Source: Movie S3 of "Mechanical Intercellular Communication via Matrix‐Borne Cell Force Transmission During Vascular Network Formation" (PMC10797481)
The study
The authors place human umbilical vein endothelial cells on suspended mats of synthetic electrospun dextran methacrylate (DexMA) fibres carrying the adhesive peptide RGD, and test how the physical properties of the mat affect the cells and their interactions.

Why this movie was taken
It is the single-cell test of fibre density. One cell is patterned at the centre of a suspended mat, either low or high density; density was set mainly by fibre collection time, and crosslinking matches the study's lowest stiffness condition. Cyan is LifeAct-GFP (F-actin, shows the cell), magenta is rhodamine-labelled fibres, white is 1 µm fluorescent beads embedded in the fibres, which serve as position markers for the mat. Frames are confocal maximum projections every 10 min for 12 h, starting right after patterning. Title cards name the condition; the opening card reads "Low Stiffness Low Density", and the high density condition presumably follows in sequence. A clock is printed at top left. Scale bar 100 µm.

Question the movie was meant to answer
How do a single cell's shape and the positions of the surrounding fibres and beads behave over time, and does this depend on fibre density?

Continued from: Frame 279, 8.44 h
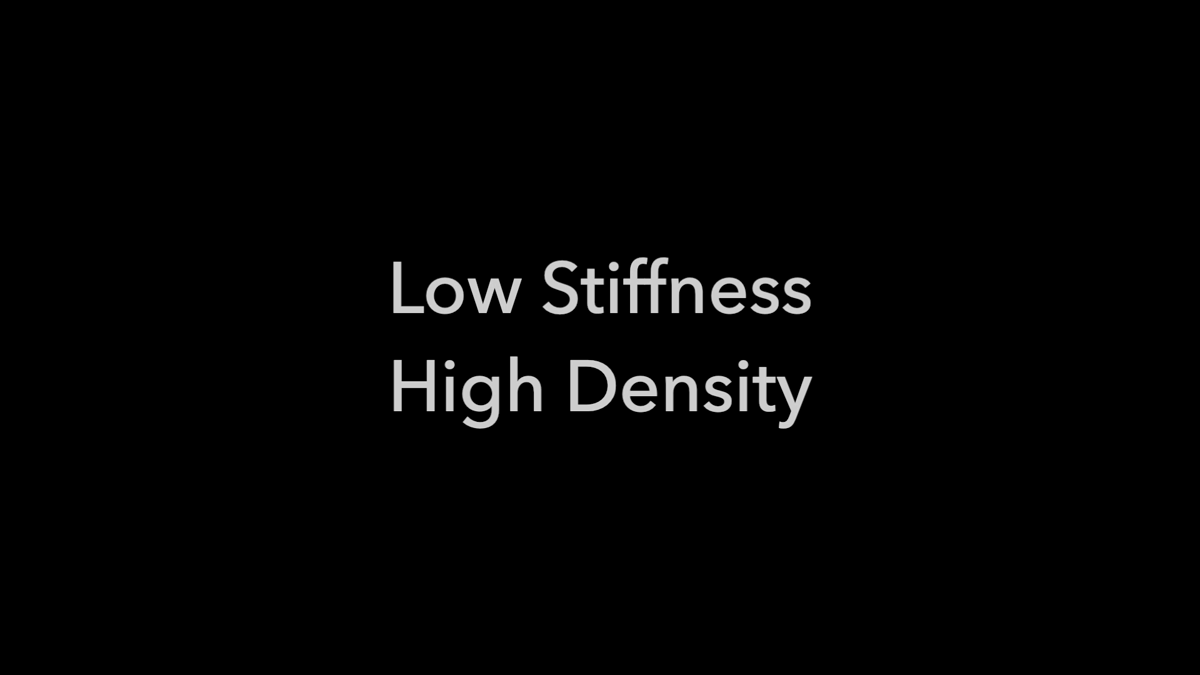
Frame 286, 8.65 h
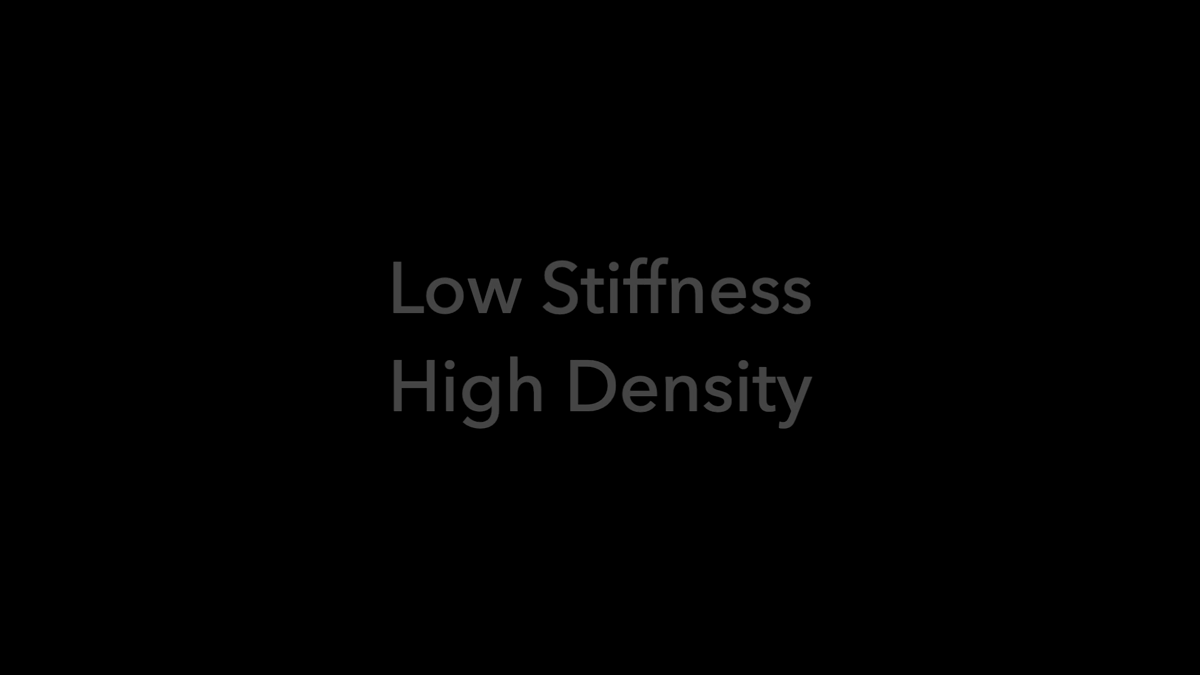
The high density endothelial cell and its fibres are still hidden: only the title fades, an editing transition, so this interval adds nothing on adhesion, actin or recruitment, and the density comparison remains open.

When the cell appears, the form of its protrusions will be worth reading alongside bead movement. The sparse-mat cell reached out in thin, isolated spikes, which I attributed to adhesion being possible only along scattered fibres. If that is right, closely spaced RGD-bearing fibres should let neighbouring adhesions support a broader actin-rich edge, perhaps from the first image. Thin spikes again, despite many fibres within reach, would weaken that explanation and point instead to the cell's own protrusive program or to the small diameter of each fibre.

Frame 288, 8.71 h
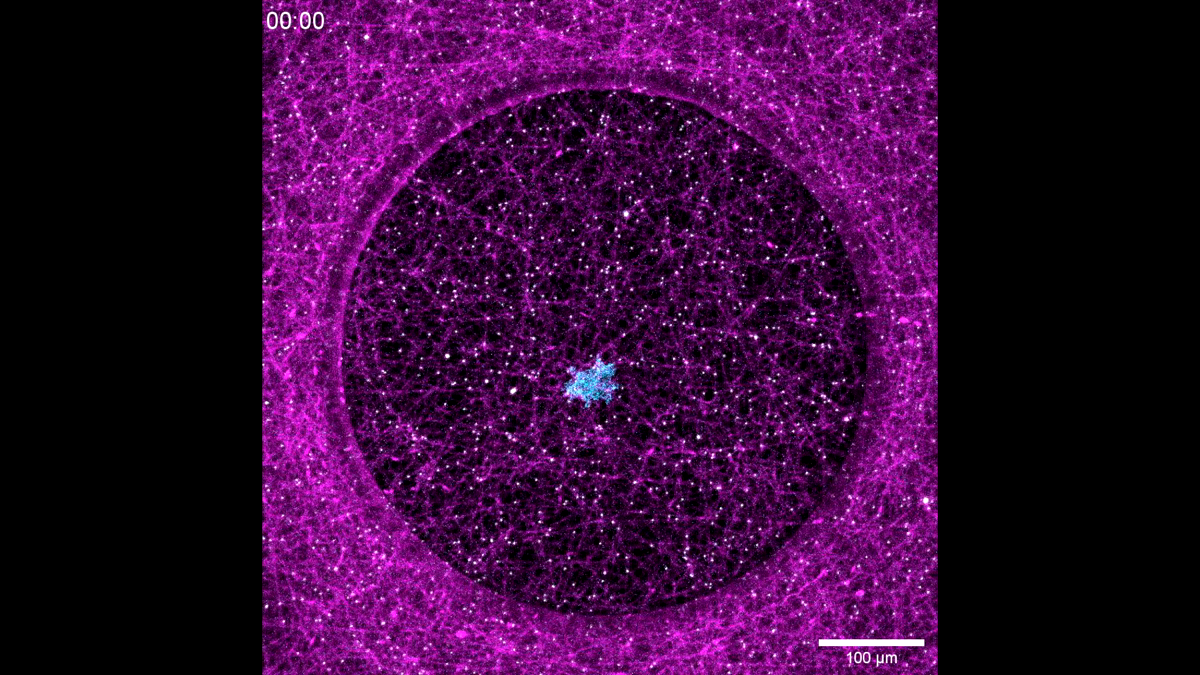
The high density endothelial cell has also attached and begun to spread by 00:00, but with a different footing. It is about 50 µm across, slightly wider than the sparse-mat cell at its start, and LifeAct-GFP outlines a ragged body with many short, blunt lobes on all sides instead of a few pointed arms. Integrins can probably find RGD in almost every direction here, because the fibres form a continuous mesh with gaps mostly around 10–20 µm, smaller than the cell. The edge is still broken rather than a smooth sheet, so the cell probably still advances fibre by fibre, only along more of them at once.

The mat shows no obvious tangle or radial strands converging on the cell, so any pulling so far has not visibly reorganised it. Its many crossings should share load, and the plentiful beads give a much finer reference for displacement. One image cannot reveal traction; the test is whether nearby beads move inward.

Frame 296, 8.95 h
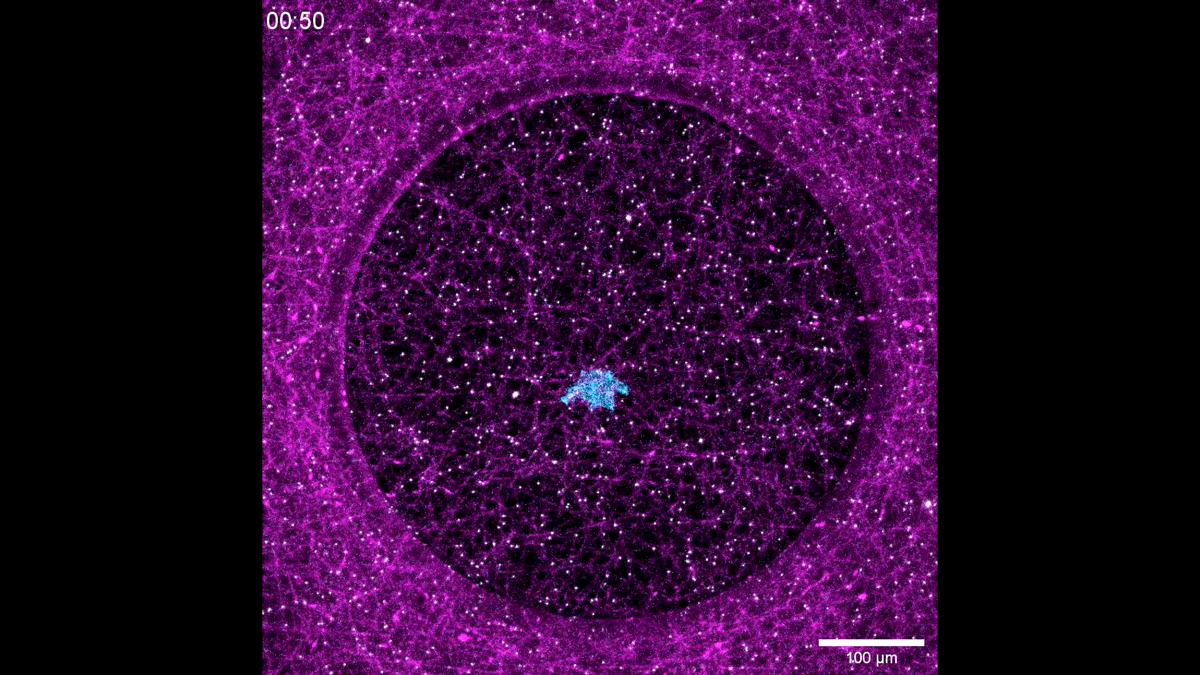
The high density endothelial cell spends its first 50 minutes redistributing its protrusions, while the mat around it holds almost still. Its span grows from about 50 to 65 µm along one axis and shrinks from about 50 to 40 µm across it, so this is polarisation more than net spreading. Lobes turn over quickly: a pointed arm on its upper side at 00:30 is gone by 00:50, when two opposite arms dominate. Actin is probably testing many RGD contacts, with retracting regions supplying membrane and actin to arms that hold.

The bright bead about 45 µm from the cell edge shifts roughly 4 µm, but so do distant beads and the rim, so this is shared drift, not recruitment. The sparse-mat cell reached a similar span in its first hour while visibly drawing fibres in, so the early contrast lies in mat movement, not spread length. Crossings probably share the load, but weaker contraction is also possible, and displacement right beneath the cell remains hard to judge.

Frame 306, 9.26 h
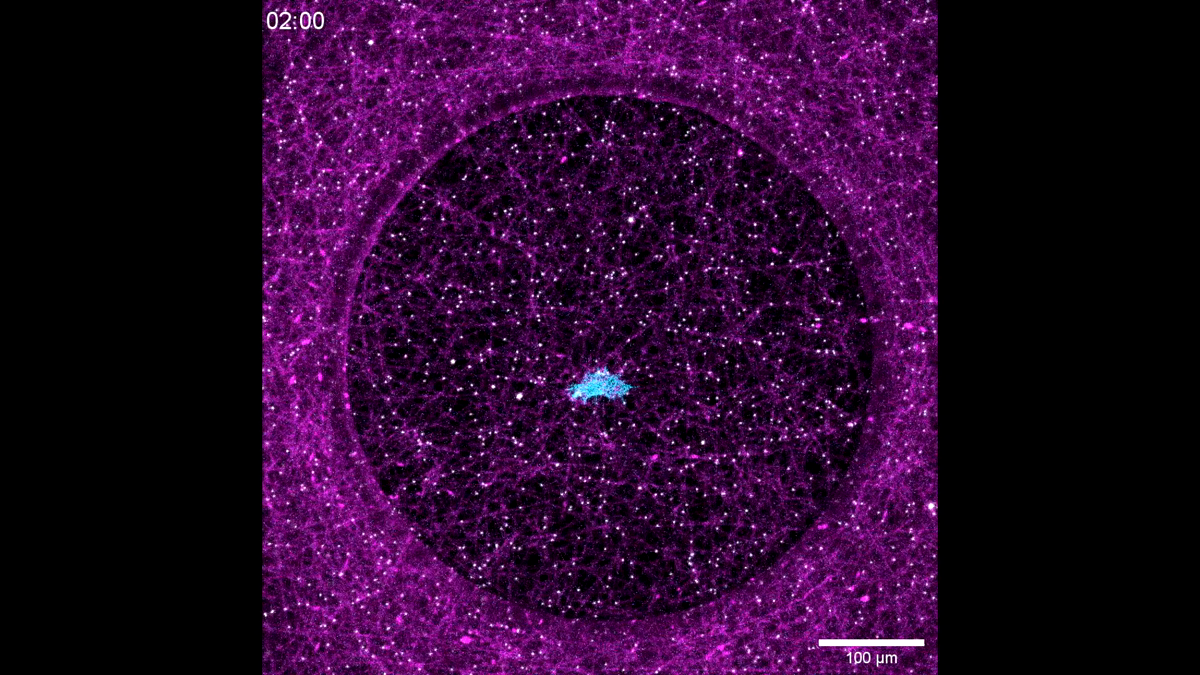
The high density endothelial cell first spreads, then contracts, and it is now beginning to pull lightly on the mat. By 01:20 it is star-shaped, about 68 by 53 µm, with pointed arms on most sides. Many remain at 01:40, but by 02:00 they have shortened and the body is compact, about 60 by 35 µm. LifeAct signal brightens, probably because F-actin is packed into a smaller, thicker body, although new actin assembly is possible.

After subtracting the drift shared with the rim, the bright bead beside the cell has moved a little over 1 µm toward it, and about twenty beads around that one have shifted by the same amount, while beads farther off have hardly moved. Fine strands also radiate from the cell edge. The shift is small but shared locally, as expected if crossed fibres pass a weak myosin pull to one another. The sparse-mat cell had also lost its spikes by 01:50, so density has not prevented retraction. This weakens my idea that yielding fibres alone cause collapse; here, arms may retract by losing adhesions or by drawing in only the nearest fibres.

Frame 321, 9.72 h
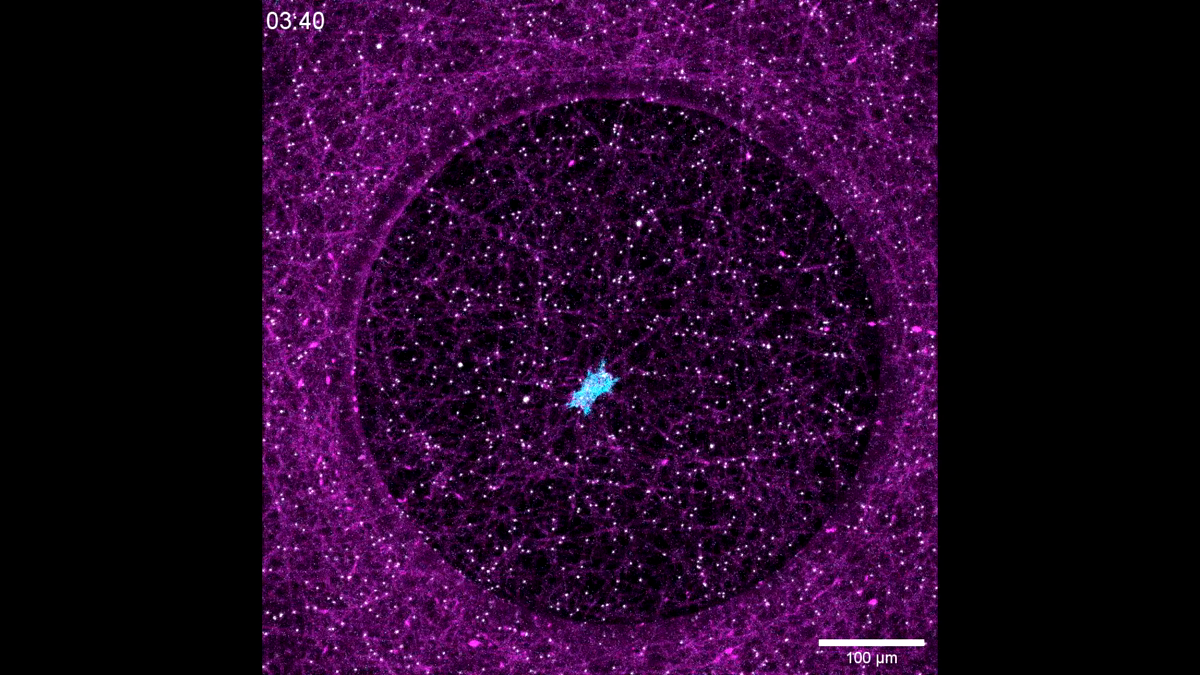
The high density endothelial cell now repolarises instead of collapsing: it contracts, then rebuilds its protrusions along a new axis. It puts out short arms at 02:20, curls into a crescent at 02:30, and is most compact, about 40–45 µm across, at 02:40. By 03:20 it is a spindle about 70 µm long, turned roughly 40–50° from its earlier axis, then shortens to about 55 µm with small spikes at both ends. Plentiful RGD contacts probably let actin find new footing quickly when old adhesions fail, though the cell's own protrusive cycle could set the rhythm.

After subtracting drift, the body shifts about 15 µm toward the nearby bright bead, but that bead does not come closer in return: it and its neighbours slip back by about 1.4 µm, which cancels the slight pull seen at 02:00. That pull was therefore brief, and the mesh probably returned elastically when the cell changed its grip. The cell appears to move across the mesh more than it gathers it, unlike the sparse-mat cell, although displacement directly beneath it stays unresolved.

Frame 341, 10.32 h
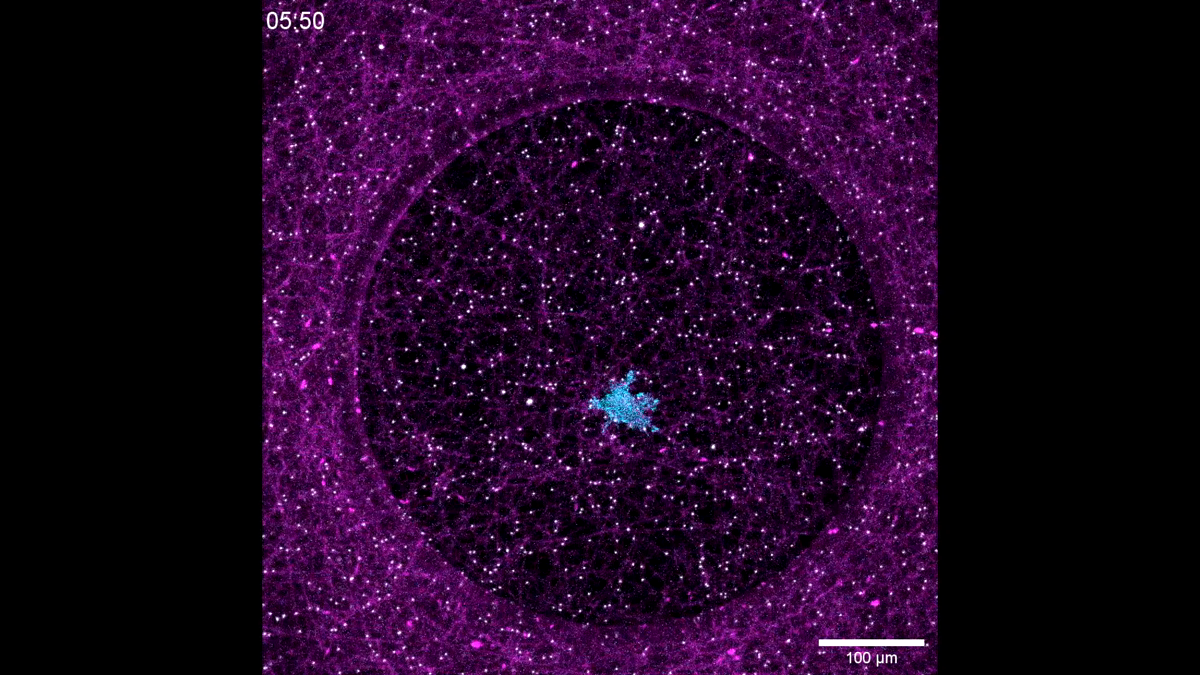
The high density endothelial cell reverses course and crawls across the mesh by swapping one set of protrusions for another. By 04:20 it is three-armed, with one arm toward the bright bead. That arm has retracted by 05:00 while an opposite lobe, growing since 04:20, becomes a long arm, leaving a spindle about 80 µm long. By 05:50 the cell has broadened around this new front to about 65 by 60 µm. Its LifeAct signal dims, probably because F-actin is spread through a thinner body. Net of drift, the body travels about 30 µm away from the bead, which follows it by only 1–2 µm.

On the leading side, however, a bright fibre spot about 50 µm beyond the cell body's edge shifts about 11 µm toward the cell, most of it after 05:00, and a few beads near it also move several micrometres. New adhesions there are probably transmitting myosin pull, so my view that this cell hardly gathers the mat was too strong: strong recruitment is local and directional. Other beads within 130 µm converge by only about 1 µm. Unlike the sparse-mat cell, which was rounded from 03:50, this one keeps respreading.

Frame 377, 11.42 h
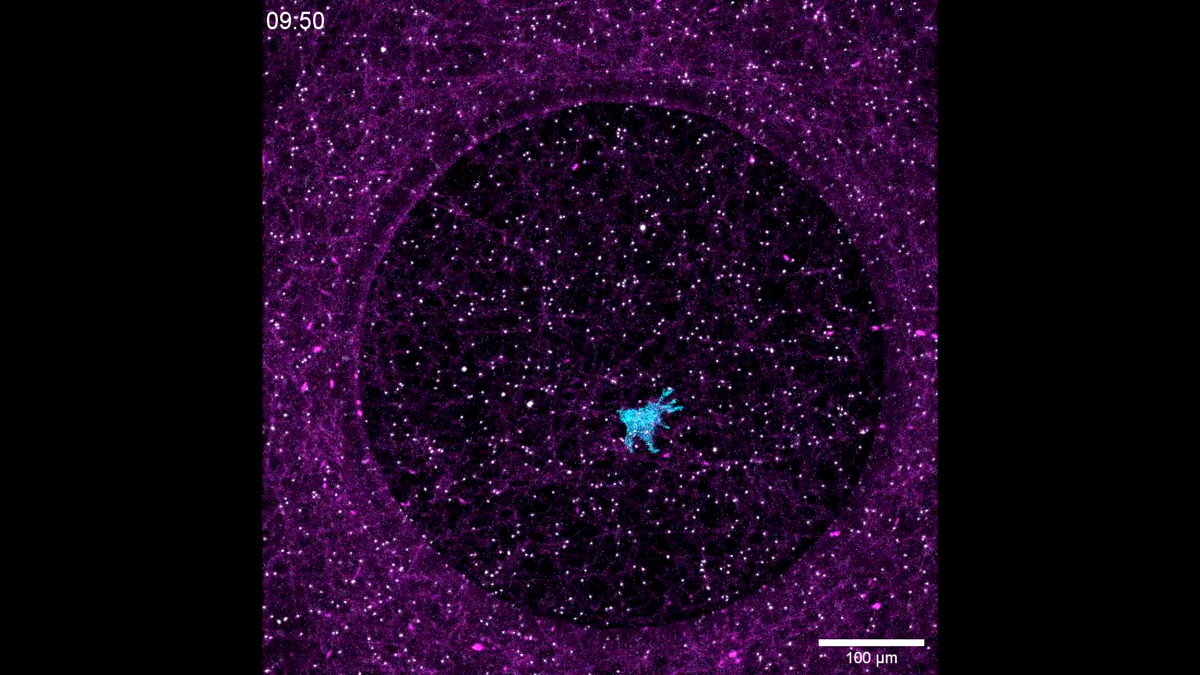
The high density endothelial cell is shuttling back and forth, and the fibres it recruits spring back when it lets go. At 06:30 it stretches to about 110 µm with arms at both ends. The arm on the former leading side then withdraws, and the fibre spot drawn in there slips back about 12 µm by 07:10, most of it within 20 min; beads that had moved with it recover about four fifths of their shift. Release of adhesions on an elastic mesh explains this best. The body follows the surviving arm toward the bright bead until 07:50, sprouts thin arms all round at 08:30, and returns about 70 µm by 09:50, shrinking to about 45 µm across on the way at 09:20. As it nears the fibre spot, the spot is pulled toward it again by about 9 µm.

The bright bead and its neighbours move together by only 1–2 µm even when the cell's edge comes within about 20 µm, so large displacement is confined to particular fibres. Crossings probably store the load and restore the mesh; on the sparse mat, beads recovered only about a quarter of their shift when that cell rounded. The fading of fibre signal everywhere is probably photobleaching, not fibre loss.

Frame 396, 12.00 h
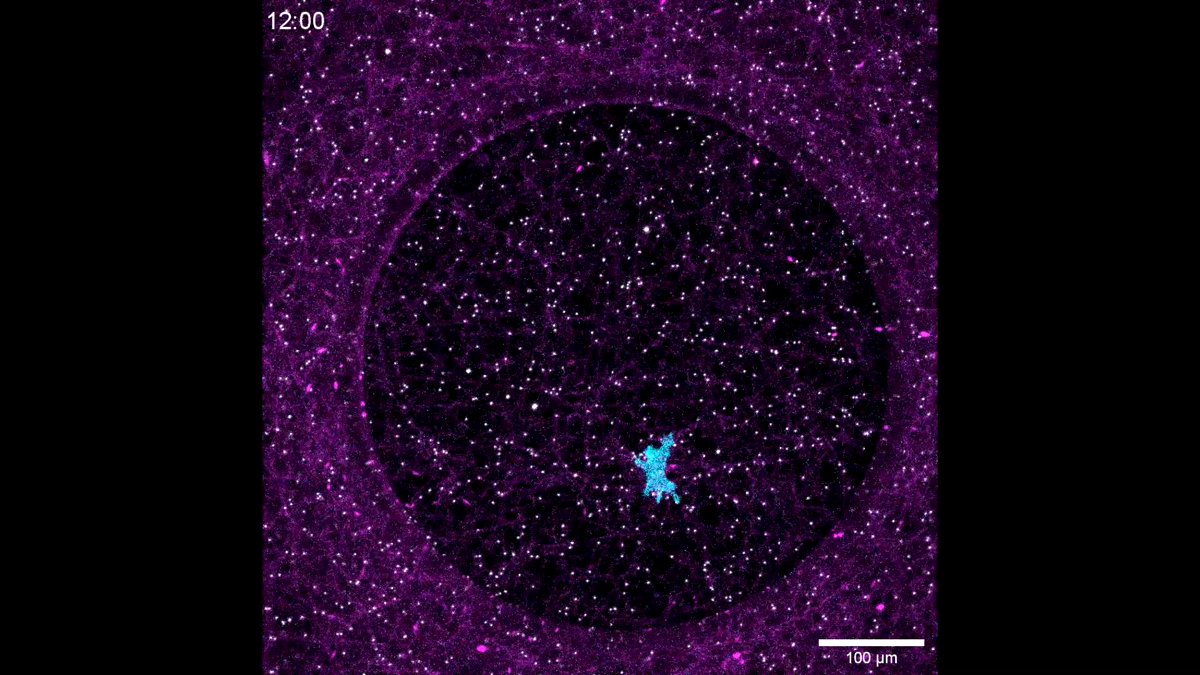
The high density endothelial cell ends its run with one more stretch-and-release step, moving its body about 45 µm over roughly two hours, net of drift. From a many-armed shape it pulls into a spindle about 120 µm long by 11:00, with small actin-rich feet splayed at both ends. Between 11:10 and 11:30 the far arm snaps back about 65 µm while the opposite foot largely holds, probably because adhesions failed at one end under myosin tension. That leaves a short, narrow rod under 60 µm long in which LifeAct brightens, then the cell respreads into a short-armed body about 65 µm long.

The recruited fibre spot is drawn a little farther in until about 10:10, then returns by 11:00 to within about 3 µm of its position at the start of the run and stays near there, through elastic recoil or a pull from the advancing foot. Other beads mostly keep their spacing.

My expectation of broader, steadier spreading on the dense mat was wrong: both cells cycle and reach similar lengths, although this one never rounds up for hours. Density seems instead to limit lasting fibre gathering and favour crawling, from one cell each.

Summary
An endothelial cell grips RGD on DexMA fibres through integrins, pushes out actin protrusions and probably pulls back with myosin II; how far fibres yield seems to depend on their neighbours. Times are from the printed clock.

On the sparse mat, the cell reached 60–65 µm by 01:00 with thin spikes while beads out to 130 µm converged on it by about 8 µm. It lost its spikes by 01:50, regrew them by 02:40, and was a blebbing ball about 30 µm across from 03:50. The mat then relaxed partly: beads drawn in 11 µm slipped back to 7 µm. Arms returned briefly at 08:00 and lastingly from 08:30, followed by the strongest recruitment of the run, to about 28 µm by 10:40. By 11:50 the cell was 120 µm long, and it was still hauling in beads along one process at the end.

On the dense mat, the cell began about 50 µm across with many blunt lobes, contracted by 02:00–02:40, then repeatedly repolarised and crawled. It reached about 110 µm at 06:30 and 120 µm at 11:00, ending short-armed at 12:00. Beads converged by no more than about 2 µm on average, although one fibre spot and a few beads near it moved up to about 13 µm, and the spot returned almost to its start.

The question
The movie answers this for matrix movement: convergence is roughly tenfold larger on the sparse mat, reaches farther and is only partly reversed, whereas dense-mat displacement stays small, local and largely reversible. This agrees with earlier work on cell populations, where denser DexMA mats gave graded lower bead displacement (PMC6327038). Shape differs less than I expected. Both cells cycle between compact and elongated forms with similar maximum lengths, but only the sparse-mat cell stays rounded for hours. In the study's companion single-cell movie, a low stiffness, intermediate density cell also recruited about 8 µm in the first hour, rounded from about 02:30 to 07:00 and respread, whereas a high stiffness cell barely moved its beads and did not round up again once spread. Long rounding therefore accompanies strong recruitment in these examples. One cell per condition, unmeasured force, projected images, and bead motion hidden beneath the cell prevent a firm causal conclusion.

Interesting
1. The sparse-mat cell recovers from hours of rounding, and its arms extend before the mat moves again. Gathered fibres may eventually provide enough ligand and resistance to respread, or the cell may recover internally. The order is clear and a similar recovery occurs in the companion movie, but the cause is uncertain. Laser-cutting the gathered bundles before respreading, with adhesion imaging and more cells, would test this.

2. Both mats recoil, but unequally. The most displaced dense-mat beads recovered about four fifths of their shift once the cell's arm let go, against about a quarter on the sparse mat when that cell rounded. Crossings may store strain elastically, whereas loose fibres slide and entangle. Earlier work found limited fibre recovery after endothelial cells were lysed on DexMA mats (PMC6327038), which favours lasting rearrangement, but the rounded cell here may still have been pulling. Adding blebbistatin or lysing the cell late in each run would separate tension from permanent rearrangement.

3. The dense-mat cell crawls by stretch and release, reversing direction, while a bead within about 20 µm and its neighbours move only 1–2 µm and a fibre spot farther out responds strongly. Traction may follow particular connected fibres, or the cell may not contact that bead's layer. The movement is clear, the mechanism tentative. Three-dimensional imaging of labelled paxillin, fibres and beads would show which fibres bear load.

